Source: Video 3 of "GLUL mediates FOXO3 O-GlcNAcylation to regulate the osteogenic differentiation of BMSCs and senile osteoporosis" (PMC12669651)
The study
The authors study what GLUL does in BMSCs, bone formation and age-related bone loss, using mice, patient samples and cultured cells. One part tests whether the E3 ubiquitin ligase TRIM25 interacts with GLUL and with UAP1, an enzyme that makes UDP-GlcNAc.

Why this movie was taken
To follow the three proteins together in living cells. Cells were cotransfected with plasmids for GFP-TRIM25 (green), RFP-GLUL (red) and BFP-UAP1 (blue). The video legend says the cells are BMSCs; the matching figure legend says HEK293T, so the cell type is not certain. Panels: top left blue, top right green, middle left red, middle right transmitted light (no fluorescence), bottom left merge; the bottom right is empty. The panel-to-protein match is inferred from the colours. No clock or scale bar is visible in the frames supplied; frame interval, total duration and scale are not stated.

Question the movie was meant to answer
Where are the three tagged proteins in living cells over time, and do their signals coincide or not?

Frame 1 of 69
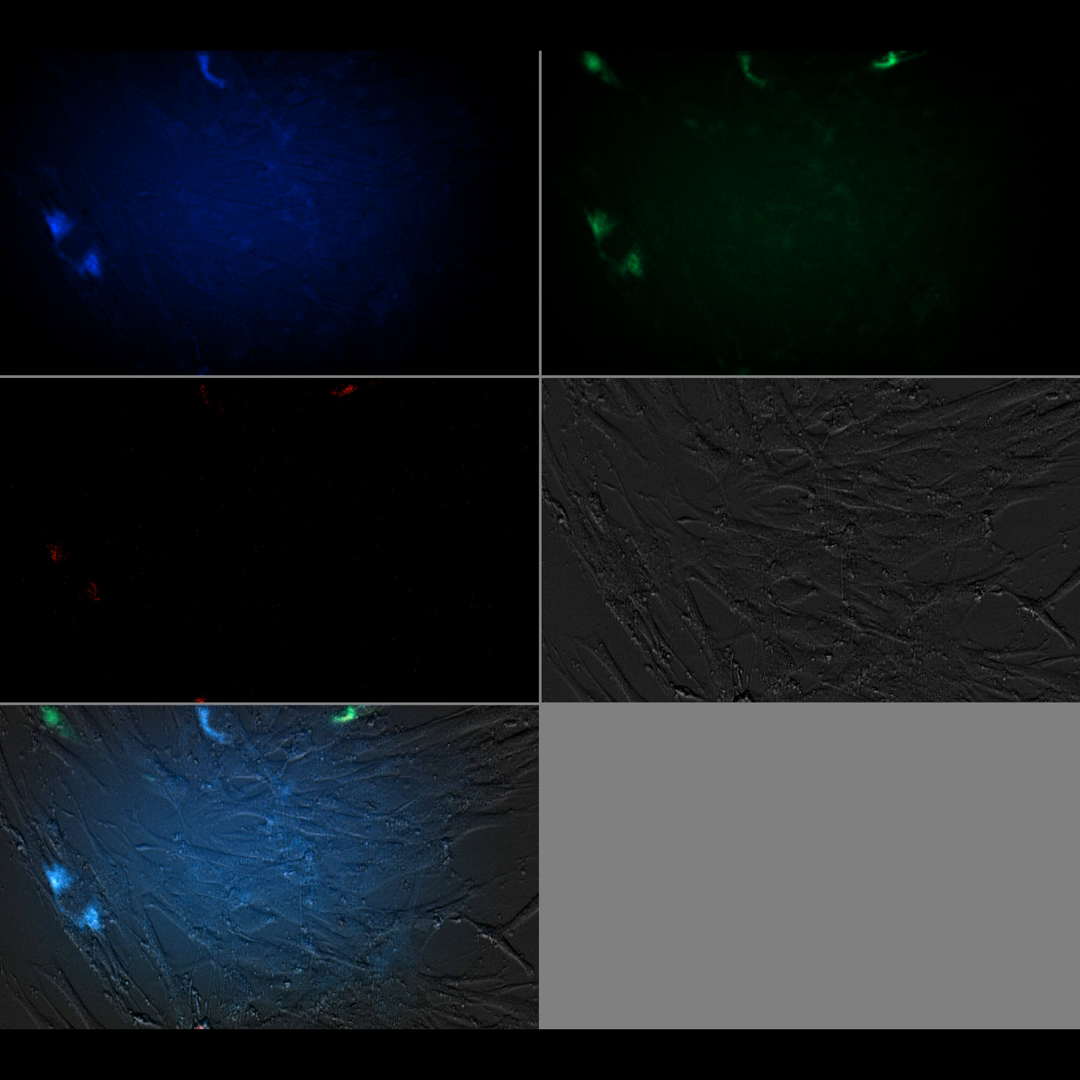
The system is a layer of adherent cells, a few of which carry tagged versions of three proteins that are largely cytosolic in other work. GLUL joins glutamate and ammonia into glutamine. Glutamine feeds the hexosamine pathway, whose late enzyme UAP1 makes UDP-GlcNAc, the sugar donor for glycosylation. TRIM25 attaches ubiquitin to its substrates, which can send them to the proteasome or change their activity. The experiment asks whether TRIM25 shares space with both enzymes, as it would if it bound or regulated them.

The cells are long, spindle-shaped and overlapping in transmitted light, which fits BMSCs better than HEK293T. Only a handful express the plasmids, and unevenly. Two neighbouring bright bodies, either two cells or two parts of one, hold UAP1 and TRIM25 in matching regions, with weak, grainy GLUL inside them. A curved cell at the field edge also carries all three, with little GLUL. Two others show strong TRIM25 without clear UAP1, and only one of them has evident GLUL. The broad central haze in the UAP1 channel is probably background, not protein.

So the three proteins already coincide in some cells, but at this resolution that shows coexpression in shared regions, not binding.

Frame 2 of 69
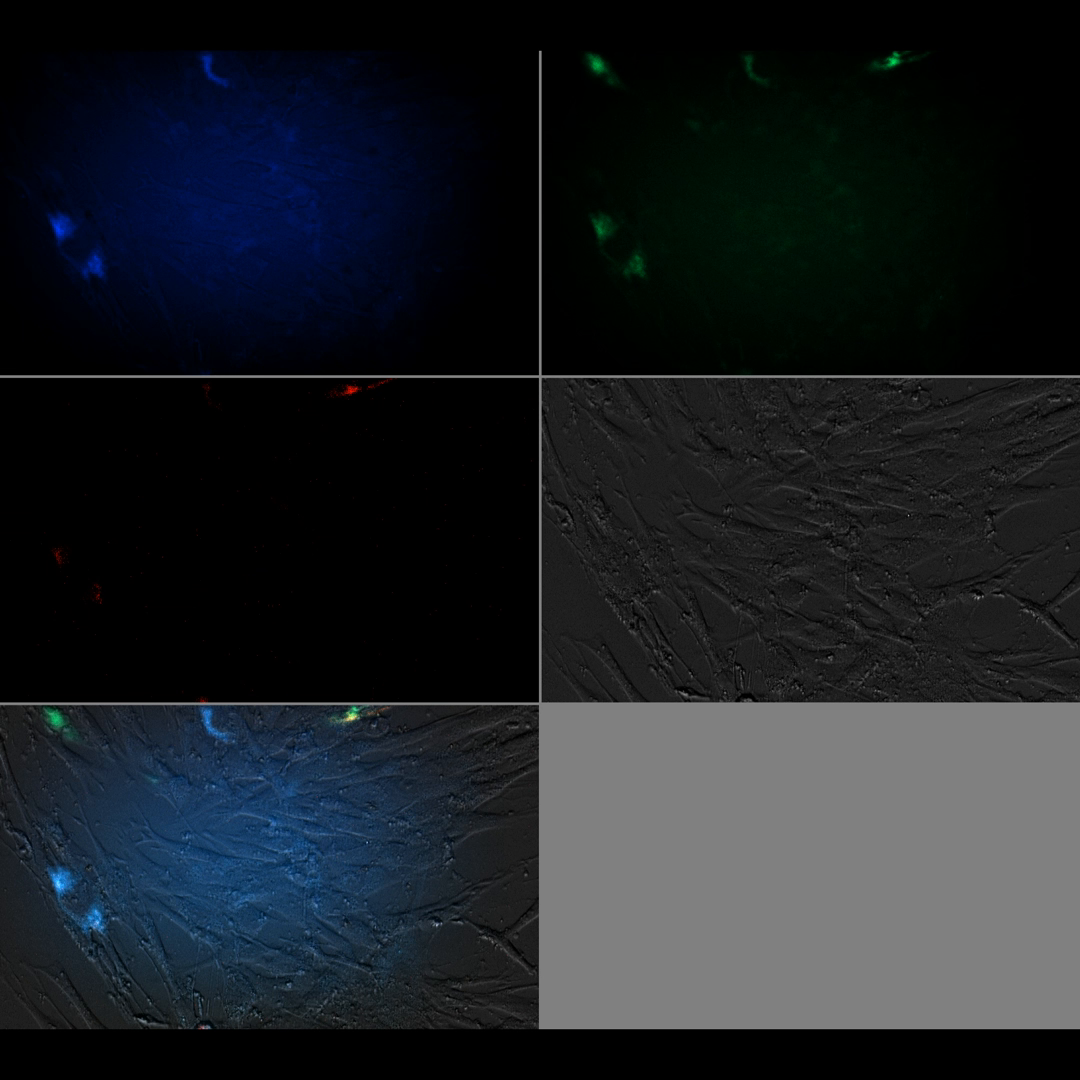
The cell at the field edge that already held TRIM25 and GLUL now shows more GLUL, both in its body and along a thin process. GLUL overlaps TRIM25 in the body, but the process is relatively richer in GLUL, so the two tagged proteins are not distributed in the same ratio throughout this cell. More RFP-GLUL may be accumulating as newly made protein folds and its tag matures, or the protein may be spreading through the cytoplasm. However, the whole field has shifted slightly, so a focus change or more of this cell entering view could also explain it; one interval cannot separate these.

In the paired bodies, UAP1 and TRIM25 keep their matching regions, and grainy GLUL stays inside them, if anything slightly weaker. GLUL is therefore not rising in every expressing cell. TRIM25 persists alongside GLUL without evidence yet that it removes it, and the surrounding spindle-shaped cells keep their arrangement.

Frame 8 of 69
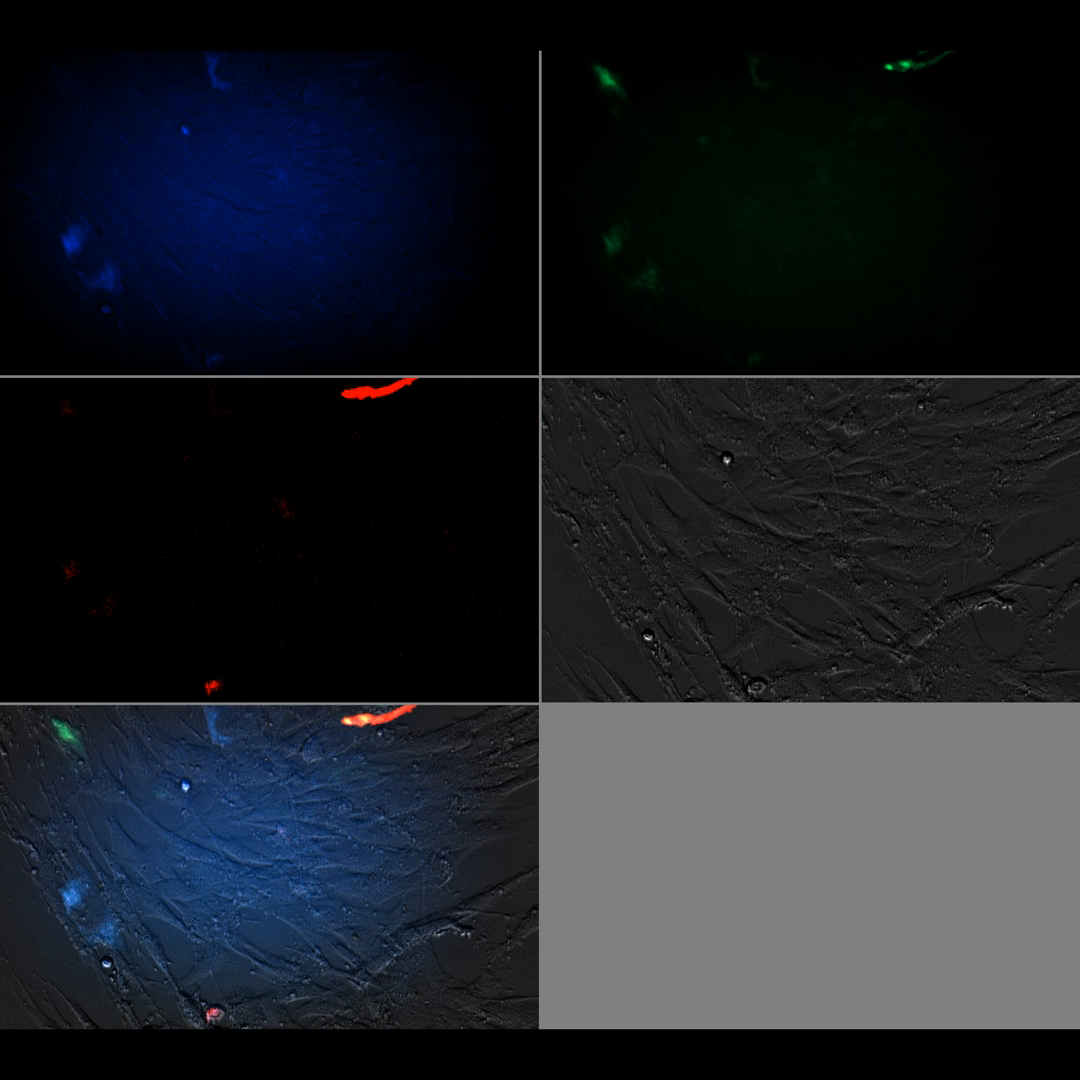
The edge cell keeps building up GLUL until its body and process are filled almost uniformly. The rise is progressive, within an outline TRIM25 had already marked, so continued synthesis and RFP maturation now look likelier than the focus or entry effects I raised earlier. TRIM25 stays in the same cell, brightest in compact spots. GLUL is now saturated, which would hide any matching spots of its own, so the apparent mismatch says little about where each protein sits. TRIM25 is not visibly clearing GLUL here, though saturation also hides the recent rate.

The cells that began with all three proteins behave differently. In the paired bodies TRIM25 falls to about half and UAP1 to about two-thirds, and the curved cell dims in both channels too. The TRIM25-rich cell at the opposite edge holds its brightness, so uniform bleaching or a field-wide focus change does not explain the fade. Protein loss, thinning or damage in the UAP1-expressing cells is more likely, though nothing here identifies which.

Faint GLUL emerges in a central cell and in the cell that had shown TRIM25 alone, consistent with ongoing expression. A rounded GLUL-positive cell, only a sliver at the start, drifts into view at another edge with weak UAP1 and TRIM25. Two small refractile bodies carry signal in the UAP1 channel; these may be dying cells or autofluorescent remnants.

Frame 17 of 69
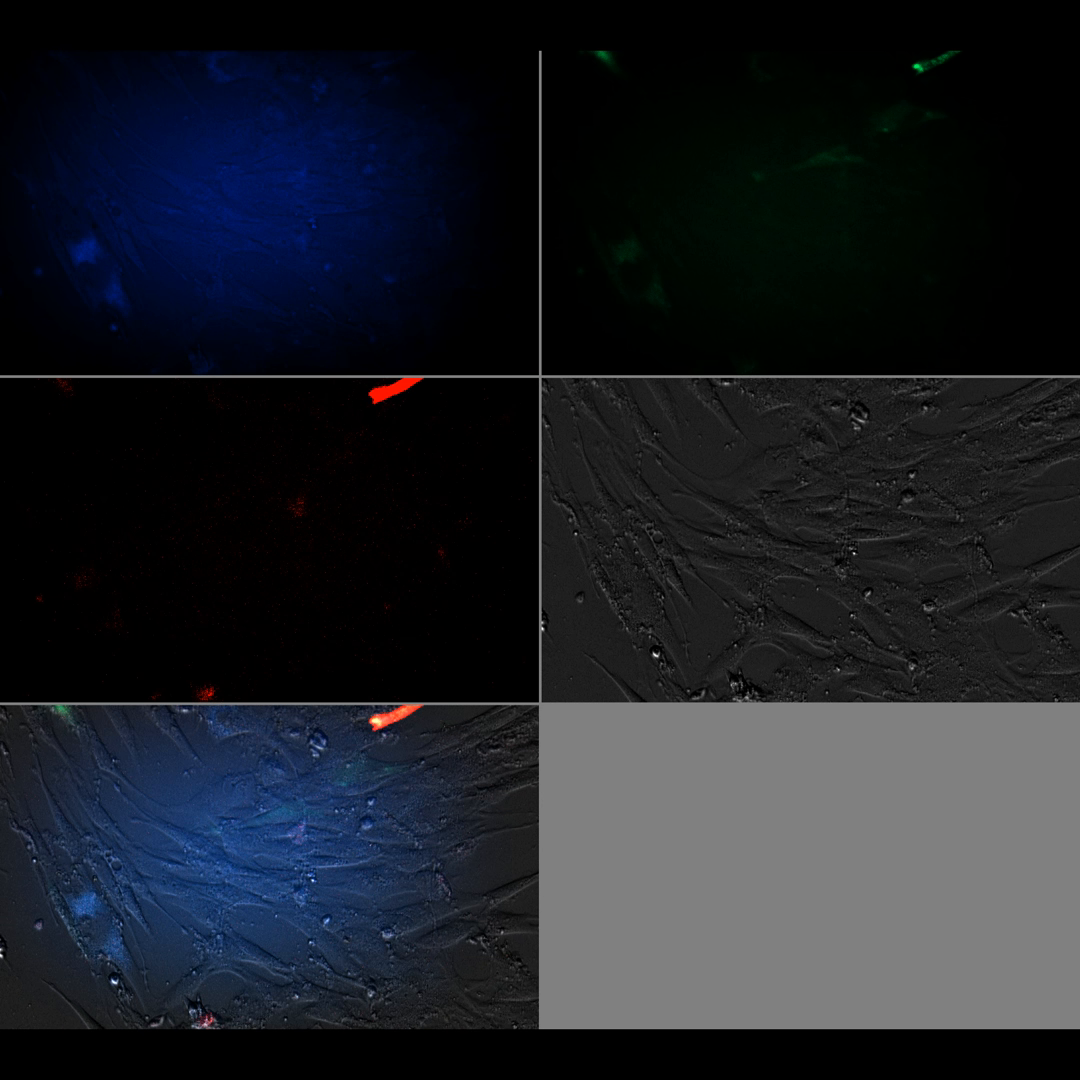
More cells are beginning to show TRIM25: two elongated central cells brighten gradually until their spindle outlines stand out, most likely because the transfected gene is still being expressed. Neither gains clear UAP1, and the grainy central GLUL lies beside the nearer one rather than filling its outline. TRIM25 expression is therefore not tied to the other two, as expected if cells take up or express the plasmids unequally.

The paired bodies now read as one spread cell: faint rims join them around a dark oval, probably a nucleus that excludes the proteins. UAP1 and TRIM25 still match closely around it and grainy GLUL persists in the same patches, but TRIM25 keeps fading somewhat faster than UAP1. The curved cell also stays faintly positive. Three-protein cells thus persist while losing signal.

The edge cell stays full of GLUL while its inner end draws back toward the field edge faster than the general drift, and its TRIM25 is now strongest at that end. The TRIM25-rich cell on the opposite side moves against the drift and mostly leaves view, so these cells are probably crawling, and its apparent loss is not degradation.

The rounded GLUL-positive cell becomes an irregular refractile cluster, suggesting cell death. New refractile bodies carrying faint signal in the UAP1 and GLUL channels may simply be autofluorescent.

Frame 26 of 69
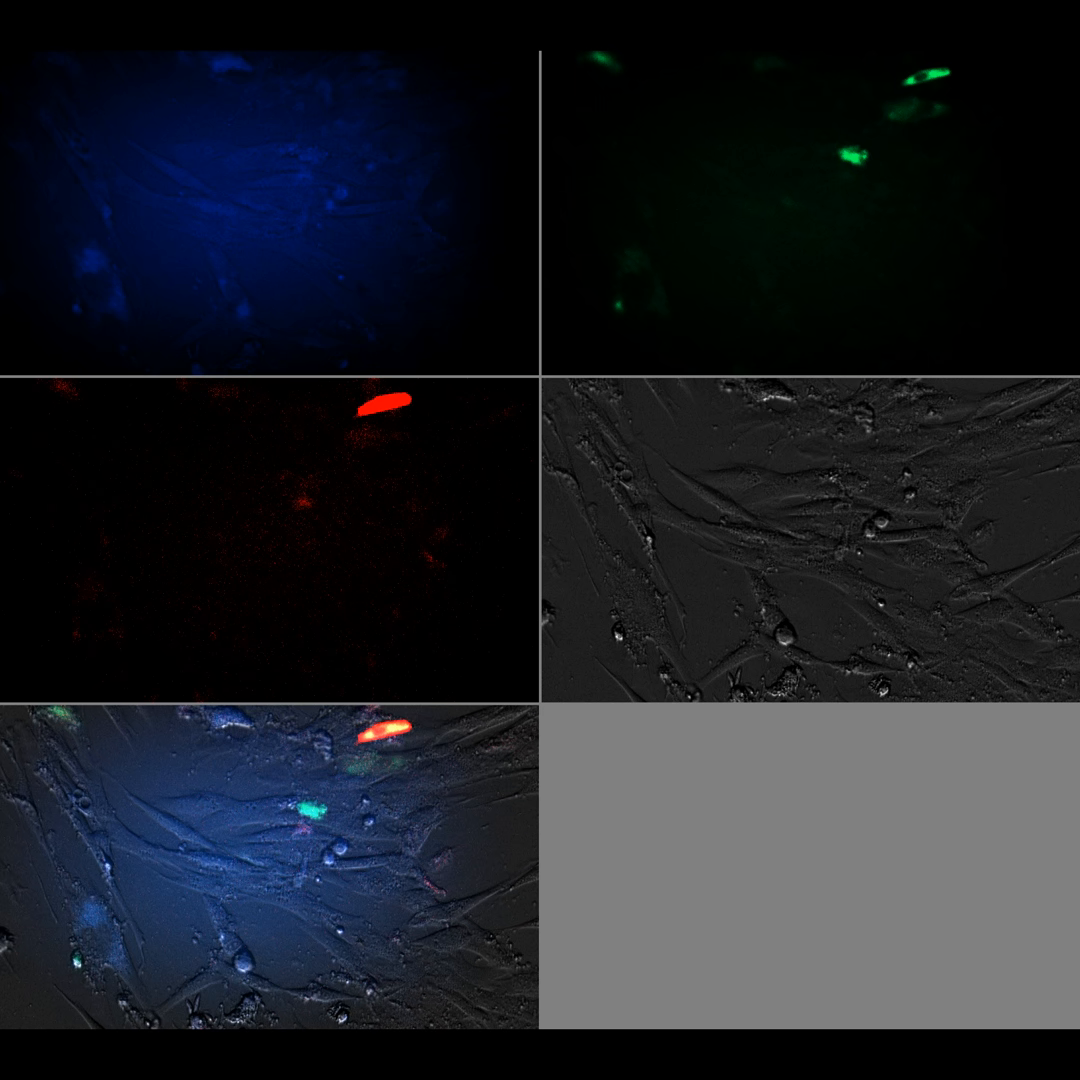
The cells are changing shape, and that is now redistributing all three proteins more than new synthesis is. The faint curved cell that has carried UAP1, TRIM25 and GLUL from the start abruptly contracts at the end of the interval into a refractile mass at the field edge. Its three signals tighten into the same place and brighten together, GLUL most clearly. This keeps one three-protein cell in view, but the overlap comes from a collapsing, possibly dying cell and is weak evidence of binding. The paired-body cell still holds matching UAP1 and TRIM25 on either side of its nucleus, at lower levels.

The nearer central TRIM25 cell shortens slowly, then likewise collapses into a small, bright clump. Contraction concentrates the protein already there, so the jump need not mean more expression; mitotic rounding or early death could cause it. GLUL still lies beside this clump, while faint GLUL now overlaps TRIM25 in the second central cell.

The edge cell retracts into a short, compact body, then re-elongates as a spindle fully in view, so its earlier withdrawal was part of crawling. TRIM25 now surrounds a dim central oval, probably the nucleus, while saturated GLUL fills the whole outline.

Two smooth round cells appear, dividing or dying, with only weak signal in the UAP1 channel. A refractile body beside the paired-body cell gains TRIM25-channel signal; autofluorescent debris could mimic colocalization there. The dying cluster loses its GLUL from view, by leakage or by drifting out.

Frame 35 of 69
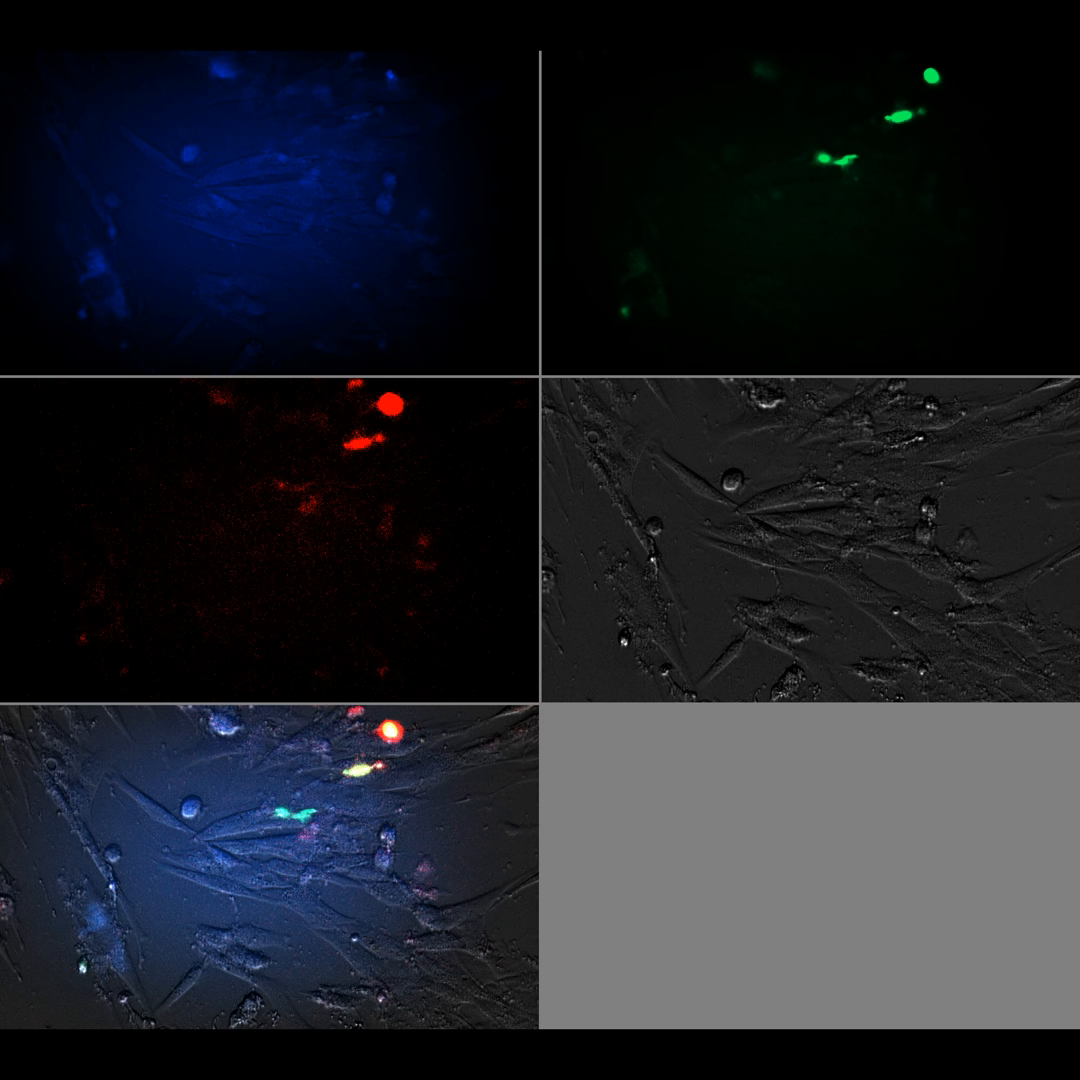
Rounding now sweeps through several cells and packs TRIM25 and GLUL together. The second central TRIM25 cell stays spread, then abruptly contracts into a ball in which both signals jump together, and soon re-elongates with a small GLUL-rich bead at one end. Much of the jump is probably the same protein in a thicker, smaller cell. The edge cell rounds late and just as suddenly. Its dim TRIM25 already reached nearly the whole GLUL outline while it was a spindle, so rounding mainly packs both into one thick body and says little about binding.

The curved cell stays a compact refractile mass with UAP1, TRIM25 and GLUL in the same place. Its TRIM25 and GLUL signals stand well above those of nearby unlabelled round cells, so autofluorescence alone does not explain the three-way overlap there. The paired-body cell also keeps UAP1, with dim TRIM25 and GLUL.

Some rounding is mitotic: a lower round cell splits into adjacent, blebbing bodies that flatten again. Re-elongation also argues against death for the second central cell, but no clear daughters appear. A spread, apparently unlabelled cell rounds too and brightens in the UAP1 channel, so the similar spot in the rounded edge cell need not be UAP1.

The TRIM25 clump re-extends and now carries faint GLUL itself, probably from late expression, so the two are no longer merely neighbours there.

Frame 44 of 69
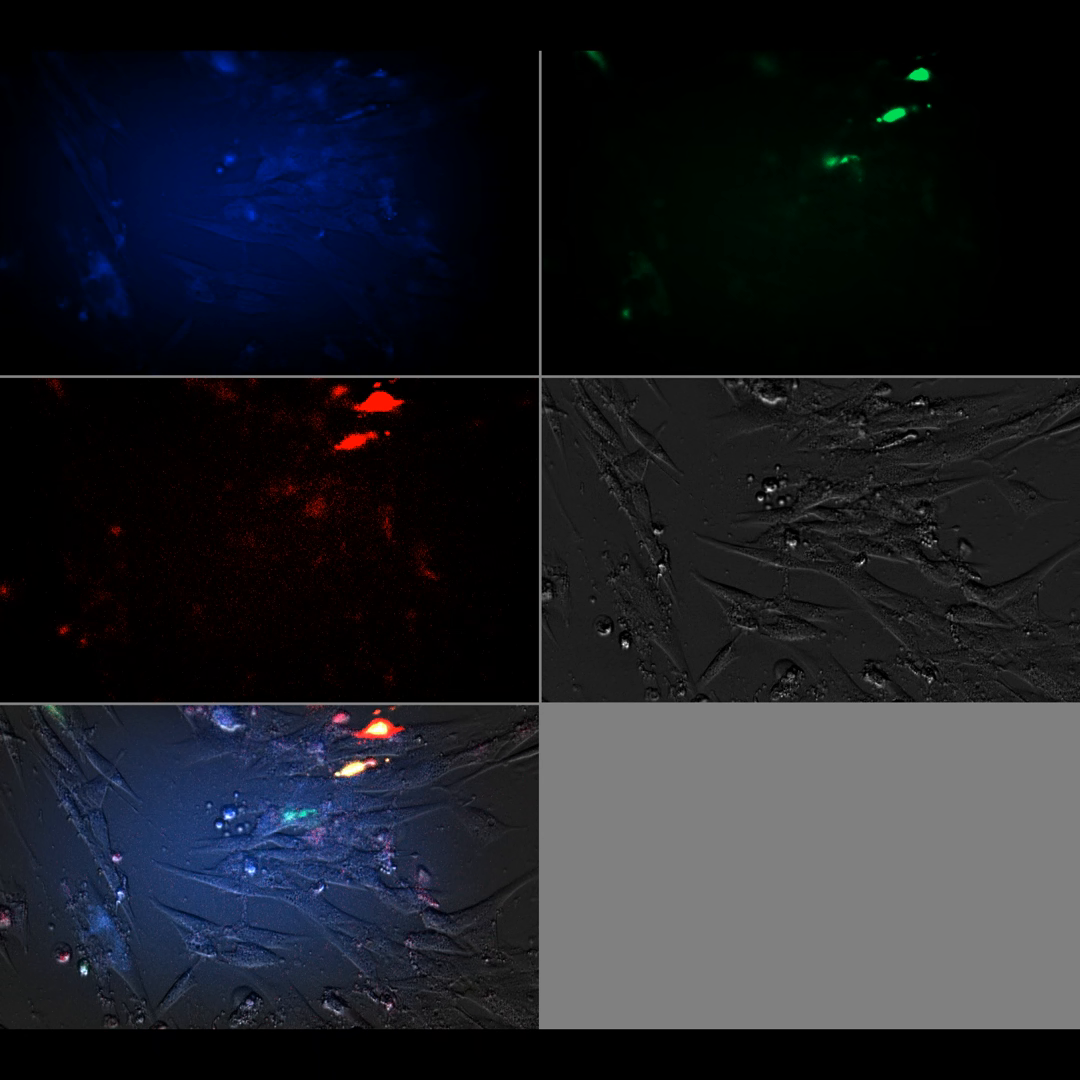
Rounding now resolves into different outcomes. The smooth round cell beside the central group blebs, then quickly breaks into a cluster of small spheres, which fits apoptosis, and a round cell on the cluster's far side also gives way to vesicle-like bodies. Both fates argue against completed mitosis there. The fragments keep UAP1-channel signal, but condensed dying material can autofluoresce, so this need not be UAP1.

The rounded edge cell re-spreads only partly. It puts out short pointed processes filled with GLUL, but its TRIM25-rich body covers little more than half its former area and it does not regain its crawling spindle shape. GLUL appears to reach further into the processes than TRIM25, although saturation exaggerates its extent. The second central cell still holds both proteins, with GLUL gaining relative to TRIM25. The collapsed curved cell never re-spreads and keeps UAP1, TRIM25 and GLUL together, so the three-protein overlap lasts, but in a cell that is probably dying or dead.

The nearer central cell's TRIM25 first splits into two lobes, then dims gradually, probably through thinning, bleaching or protein loss; two daughters are not clearly resolved. TRIM25 also reappears at the opposite edge where the TRIM25-rich cell had left view, so this is more likely that cell crawling back than late expression.

